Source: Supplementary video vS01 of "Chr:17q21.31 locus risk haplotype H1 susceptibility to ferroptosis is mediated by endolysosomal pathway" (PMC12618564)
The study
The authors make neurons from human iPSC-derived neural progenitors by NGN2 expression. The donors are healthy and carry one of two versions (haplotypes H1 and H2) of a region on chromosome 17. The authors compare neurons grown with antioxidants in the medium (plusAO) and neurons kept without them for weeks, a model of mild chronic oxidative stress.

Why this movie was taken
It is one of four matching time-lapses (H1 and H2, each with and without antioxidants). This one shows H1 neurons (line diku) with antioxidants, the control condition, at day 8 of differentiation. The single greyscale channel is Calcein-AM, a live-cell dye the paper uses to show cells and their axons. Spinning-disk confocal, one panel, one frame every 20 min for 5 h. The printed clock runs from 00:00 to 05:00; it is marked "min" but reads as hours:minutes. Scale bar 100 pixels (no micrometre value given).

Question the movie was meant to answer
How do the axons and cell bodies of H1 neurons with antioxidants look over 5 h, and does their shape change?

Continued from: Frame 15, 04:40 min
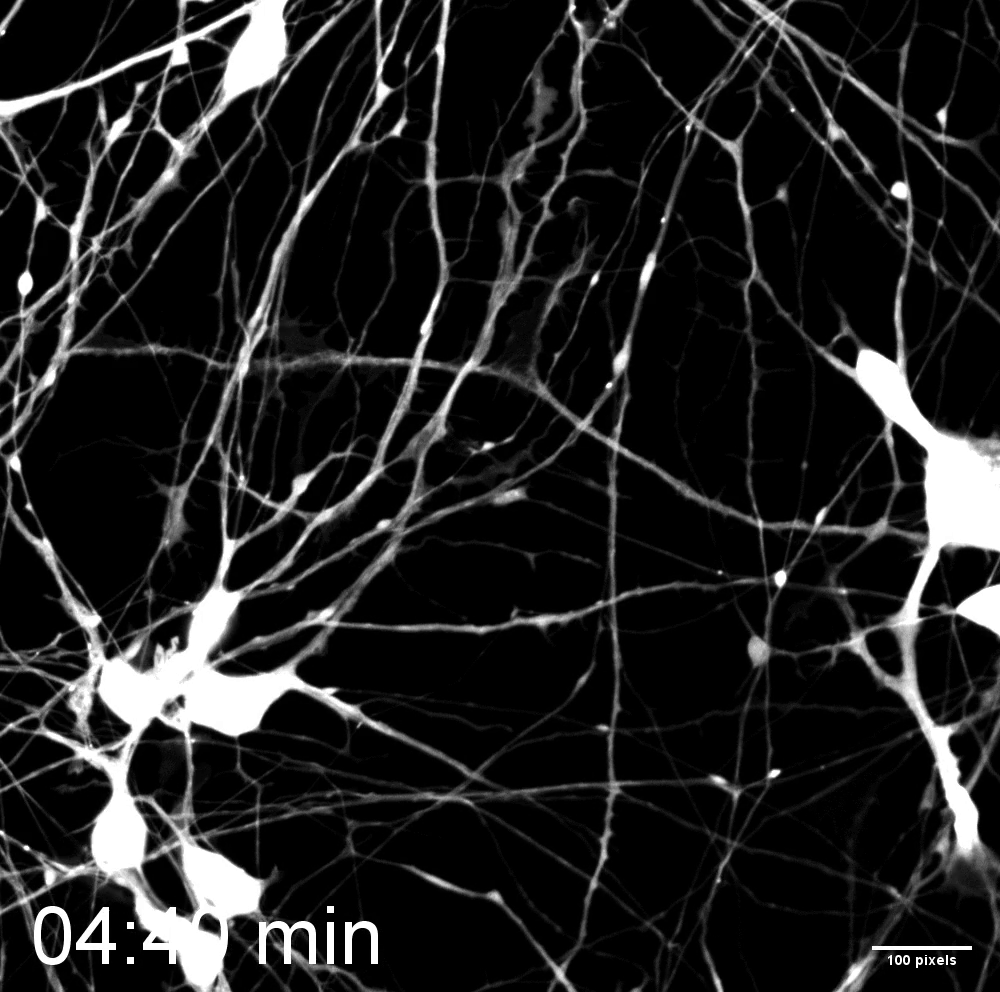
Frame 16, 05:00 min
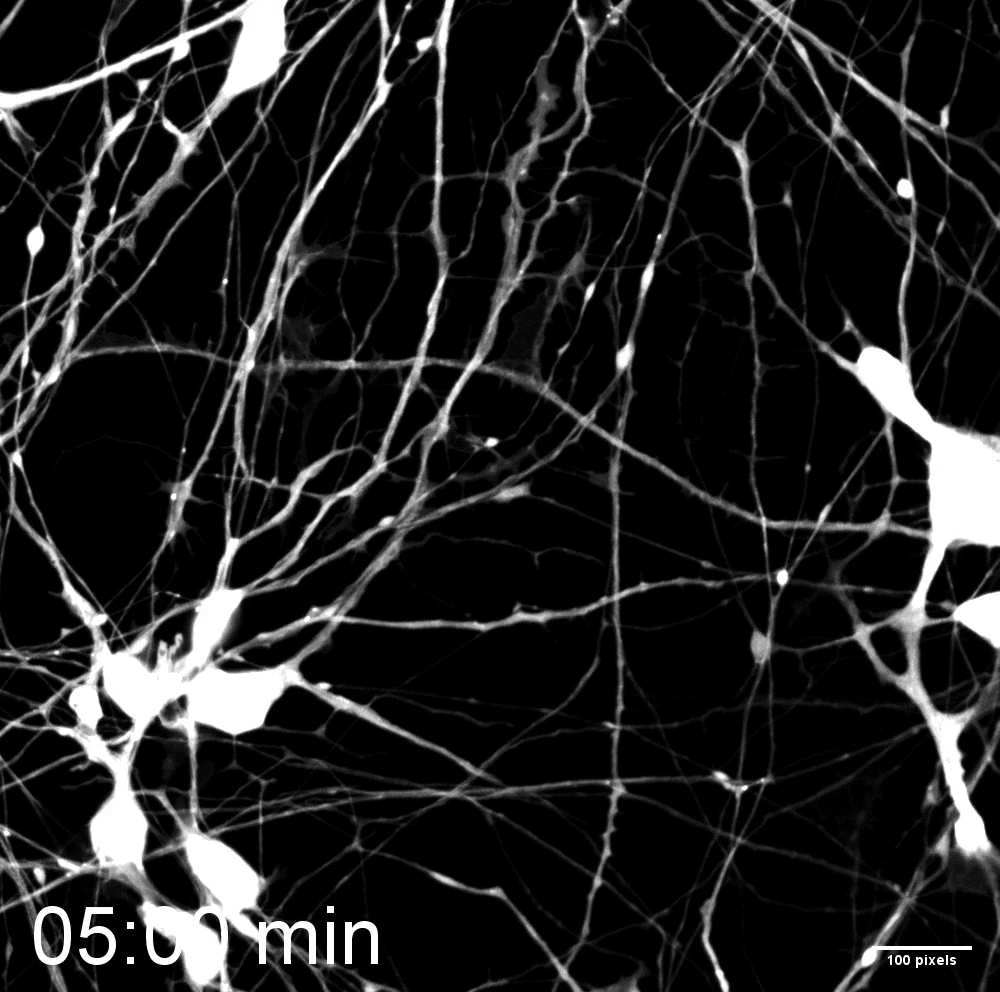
The neurons end the 5 h still redistributing cytoplasm within a connected network. Beside the lower cluster's left soma, the mottled patch becomes a compact, strongly calcein-filled body next to the process running to the soma below. This filling weakens my concern about early damage, since a leaking compartment should lose dye. Cytoplasm flowing into a varicosity or a retracting process would explain it, but a small cell body moving into focus, or swelling under stress, remains possible.

In the network below the right-hand cluster, two thick, calcein-rich segments advance along existing neurites by one to two soma widths in these 20 minutes, one led by a rounded swelling. They resemble the segment that advanced in the upper network, so growth-cone-like waves or neurites growing along others may be common here.

Above the upper soma, the swelling on the branch smooths into its shaft, and the stem resolves into parallel strands, so it is probably a bundle whose neurites can separate. The spindle near the upper-left soma moves outward again by almost a soma width, extending its reversal, as mobile cytoplasm could do.

The long neurite keeps its contact with the bundle. Somata retain calcein and major shafts stay continuous, so this healthy baseline combines persistent somata with reversible local neurite remodelling.

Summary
NGN2-induced human neurons hold a connected network while individual processes grow, withdraw and refill. Microtubules probably support the shafts and actin drives their exploring edges; calcein, held by live, sealed cells, shows only cytoplasm.

The clearest example is the right-hand cluster's long neurite. Its tip twice left the bundle ahead and twice returned: withdrawn by 00:40, rejoined at 01:40, withdrawn again from 02:00 with the shaft bowed at 02:40, and rejoined by 04:40 to 05:00 as a nearly straight shaft, though adhesion is unproven. Veils spread meanwhile at two sites along the shaft.

Below the right-hand cluster, two stout processes joined by 02:00 into a trunk that filled with cytoplasm. A new neurite entered beside the bundle at 02:20, climbed several soma widths by 03:20, then lost ground, and its rounded swelling moved outward again by 05:00. The upper-left soma shifted about 0.4 of its width toward its thick process at 01:20 and slid back at 04:20 as that process drained, leaving it rounder. Above the lower cluster, another process splayed, pulled back, then thickened again. Other somata stayed largely in place and kept their dye, with no widespread fragmentation.

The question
The movie answers the question partly. In this H1 culture with antioxidants, somata stay bright and mostly smooth, and major neurites remain long and continuous (compare 00:00 with 05:00). Shape does change: the long neurite withdraws, bows and straightens (00:40, 02:40, 05:00), and the upper-left soma rounds as its process drains (04:00 to 05:00). These changes are local and often reversible, so they fit remodelling better than degeneration. The matching H1 movie without antioxidants shows what degeneration looks like: strings of round beads already at 00:00, and a thick bundle broken into beads by 05:00. One count of bead-like spots, scaled to neurite brightness, gave 307 to 421 per frame there and 143 to 213 here. In this movie those spots show no clear rise over the later hours, but large compact swellings go from 1 to 7 per frame before 02:40 to 6 to 8 from 04:00, so mild stress cannot be excluded. Saturated somata hide internal detail, and calcein does not identify axons. One field per condition cannot prove an effect of antioxidants or haplotype; that needs replicates.

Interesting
First, a thick segment with a fingered front advances along a thin neurite in the upper network toward the lower cluster, from 00:20 to about 04:00, and two similar segments advance below the right-hand cluster at 05:00. These could be growth-cone-like waves or second neurites growing along the first. The advance is clear, its cause uncertain. Sparse membrane labelling plus an actin reporter would separate these.

Second, the long neurite's tip withdraws when a veil spreads behind it (00:40, 02:00). Actin waves in rat hippocampal neurons make growth cones retract transiently in this way (PMC5741660). Against a simple travelling wave, the veils recur at the same two places, and dim patches remain there at 05:00, so flat, non-neuronal cells or remaining progenitors might instead pull on it. My confidence is low. Imaging actin every minute, then staining for progenitor and glial markers, would test this.

Third, large compact swellings become somewhat more numerous; some move, while one near the right-hand cluster stays almost fixed. Cargo accumulation, tension or imaging stress could cause this, and mechanical stress is known to raise reversible varicosities in cultured neurons (PMC7886671). Neurite signal also rises by about a sixth over the 5 h, and by about a fifth in the H2 movie with antioxidants, which makes swellings easier to see. Counting them under different light doses, with mitochondrial and microtubule reporters, would help.

